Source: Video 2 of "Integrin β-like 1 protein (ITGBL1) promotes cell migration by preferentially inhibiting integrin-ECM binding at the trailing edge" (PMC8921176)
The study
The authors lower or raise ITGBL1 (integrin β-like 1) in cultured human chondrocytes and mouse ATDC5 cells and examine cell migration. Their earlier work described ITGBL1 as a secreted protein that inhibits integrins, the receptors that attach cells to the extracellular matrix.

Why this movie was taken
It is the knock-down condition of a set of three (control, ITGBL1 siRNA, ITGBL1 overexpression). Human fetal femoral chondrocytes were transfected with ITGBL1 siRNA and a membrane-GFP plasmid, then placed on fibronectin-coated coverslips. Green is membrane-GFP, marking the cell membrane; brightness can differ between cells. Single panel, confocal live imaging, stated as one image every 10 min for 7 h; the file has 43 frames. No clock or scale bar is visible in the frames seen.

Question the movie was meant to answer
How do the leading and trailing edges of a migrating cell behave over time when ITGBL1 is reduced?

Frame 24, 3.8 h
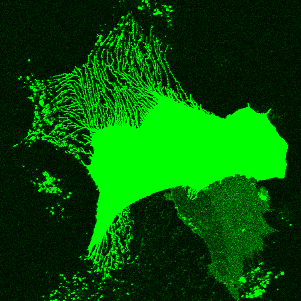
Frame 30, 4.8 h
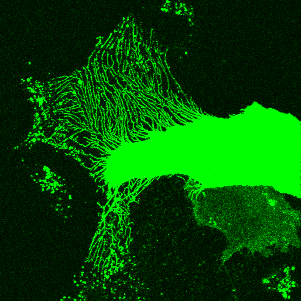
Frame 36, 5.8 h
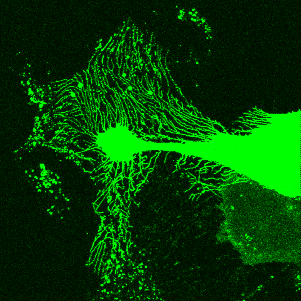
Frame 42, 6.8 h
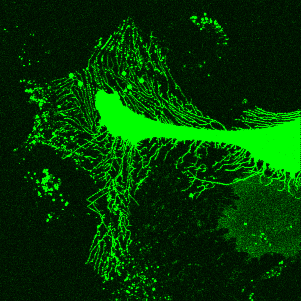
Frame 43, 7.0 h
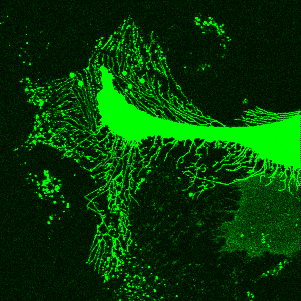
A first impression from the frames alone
The trailing end becomes a second leading end and re-invades ground it had left. Seen: the rear margin spreads into its old apical fibres from about 5.3 h. It forms a bulb, then a lobe that alternates between pointed and broad, and at 7.0 h it sends out a narrow, round-tipped process. It stays joined to the body, whose visible flanks continue to withdraw. Established: rears normally retract by contraction, and cells in other systems can respread along retraction fibres. Inference: surviving adhesions on the fibres may be reused as ready-made footholds, so a rear that strips membrane rather than releasing could store a path for reversal. The main rival is cytoplasm pushed rearward by body contraction.

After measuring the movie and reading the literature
A crawling cell's tail turns and grows back
In one cartilage cell with reduced ITGBL1, the nearly emptied tail end grew back about 27 micrometres over the web of membrane threads it had left, but what drove it, whether the threads guide it and whether the protein matters were not tested by this movie.

No test in this data set reveals what drives the event, and the one test of fibre guidance at fine scale went against it. What is seen is one cell.

The bright knock-down cell travels right and strips its left and upper margins into a web of membrane fibres. By about 5.2-5.5 h only a small lump remains at the far rear, joined to the departing body by a stalk. The lump then reverses: area 767 to 1778 px, tip 69 px up and 20 px left, about 27 um in 1.5 h (scale from Fig. 2a). It survives all tested thresholds apart from two frame-36 failures where the thin neck was cut; landmarks stay still; all gained ground had been under the cell. About half of the advance is the lump travelling, and the upper stalk margin reverses with it.

Is it a second leading end? The ragged, changing edge and the fast narrow last process suggest protrusion. Passive filling is nearly as good: the stalk loses area while the lobe first grows, and later both gain while the visible body shrinks. A saturated membrane label cannot separate the two.

Are fibres footholds? The tip path, about 106 degrees, matches fibres at 94-115 degrees, but fibres are laid along the retraction axis. Pixel by pixel, invaded ground held no more fibre than shifted maps, although a planted moderate preference was detected. Weak or field-level guidance stays possible. Fixed cells in the paper carry active integrin, pFAK and vinculin on such fibres; their reuse is untested.

Is ITGBL1 involved? Sustained reversal occurs in 1 of 1 bright knock-down cell, 0 of 1 control (largest regain 0.6%) and 0 of 1 overexpressing cell. But the overexpressing cell re-covers its trailing side for 10-30 min with a similar absolute gain (1074 against 1011 px), and the dim knock-down neighbour re-extends briefly. With one bright cell per condition no link can be claimed.

The paper prints the lobe in Fig. 2b at 7 h without describing regrowth. Its nearest sentence says cell bodies were retracted backward by retained trailing membrane, a pull rather than regrowth. Cells returning over their own footprint (PMC8257581) and cells with unstable, protruding rears (PMC7463699) are known. In a limited search I found no account of an interphase tail regrowing over its own retraction fibres, so what remains new is one example of ordinary rear instability. Counting reversals in many cells per condition, with an actin marker, would decide.

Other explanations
(a) Cytoplasm pushed or squeezed into the lobe from stalk and body: about 33%, raised from my first version. For: f34-36 lobe +271 px while stalk -856 px, so the thinning stalk could have emptied into the lobe; f37-43 lobe +581 and stalk +583 px while the in-view body loses 1578 px. I earlier counted the thinning stalk against this rival; that was wrong. A bead moving down a thin tail in Video 3 shows such transport can happen. Against: the body also leaves the field, area is not volume, and the edge becomes ragged and pointed rather than smoothly rounded. Filling and protrusion may coexist. 
(b) Pull toward still-anchored apical fibres, close to the authors' 'cell bodies were retracted backward': about 12%. For: the lobe's lower margin follows it up and anchored fibres lie ahead. Against: fibre-field bodies do not move toward the lobe and a 24 px narrow process in one interval looks like protrusion. 
(c) Drift, threshold, focus: under 3%. 
(d) Specific to low ITGBL1: cannot be told. For: the only sustained reversal of three bright cells is the knock-down one, and the dim knock-down neighbour also re-extends. Against: the opposite condition also re-covers its trailing side briefly, with a similar absolute gain (1074 px against 1011 px); n=1 each.

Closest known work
Nearest opened: PMC8257581 (passages). MDCK cells on fibronectin lines reverse polarity and re-enter visited ground, attributed to deposited footprints (cellular fibronectin and laminin found). Same: return over own track. Differs: whole-cell reversals on patterned lines; here only a tail lump re-extends over its retraction fibres while joined to a departing body. What is left as new: that one image sequence (1 cell), not a mechanism. 
PMC7463699 (opened, abstract and introduction passages only): FAK-depleted spreading fibroblasts fail to keep a stable rear and form two opposite protruding regions. Same: protrusive rear. Differs: FAK loss and spreading cells, whereas pFAK is raised here. 
Abstracts only, not opened: PMC7614879 (mitotic retraction fibres as memory of interphase shape, respreading), PMC10881163 (Cdc42 at the trailing edge), PMC10920918 (retraction fibres among non-canonical integrin adhesions).

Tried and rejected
Against my reading or unusable: (1) fibre-versus-gap test found no fibre preference, and the planted-bias control shows it would have seen a moderate one. (2) Area budget allows filling in both phases; my earlier use of the thinning stalk as evidence against filling is withdrawn. (3) The overexpressing cell's brief lobe speaks against ITGBL1 specificity. (4) Regained-area totals (main 4052, overexpression 7301, control 2148 px) go against knock-down specificity, but mix front ruffles with rear and include a f36 segmentation break, so they are not a rate. (5) First dim-cell edge track was too noisy; replaced by banded profiles, in which one band (rows 230-245) was already moving back from f33 and the advance is brief. (6) Drift and duplicated frames rejected. My earlier mention of '78 recordings' is withdrawn: the Methods wording ('78 migration images of each cell') is ambiguous.

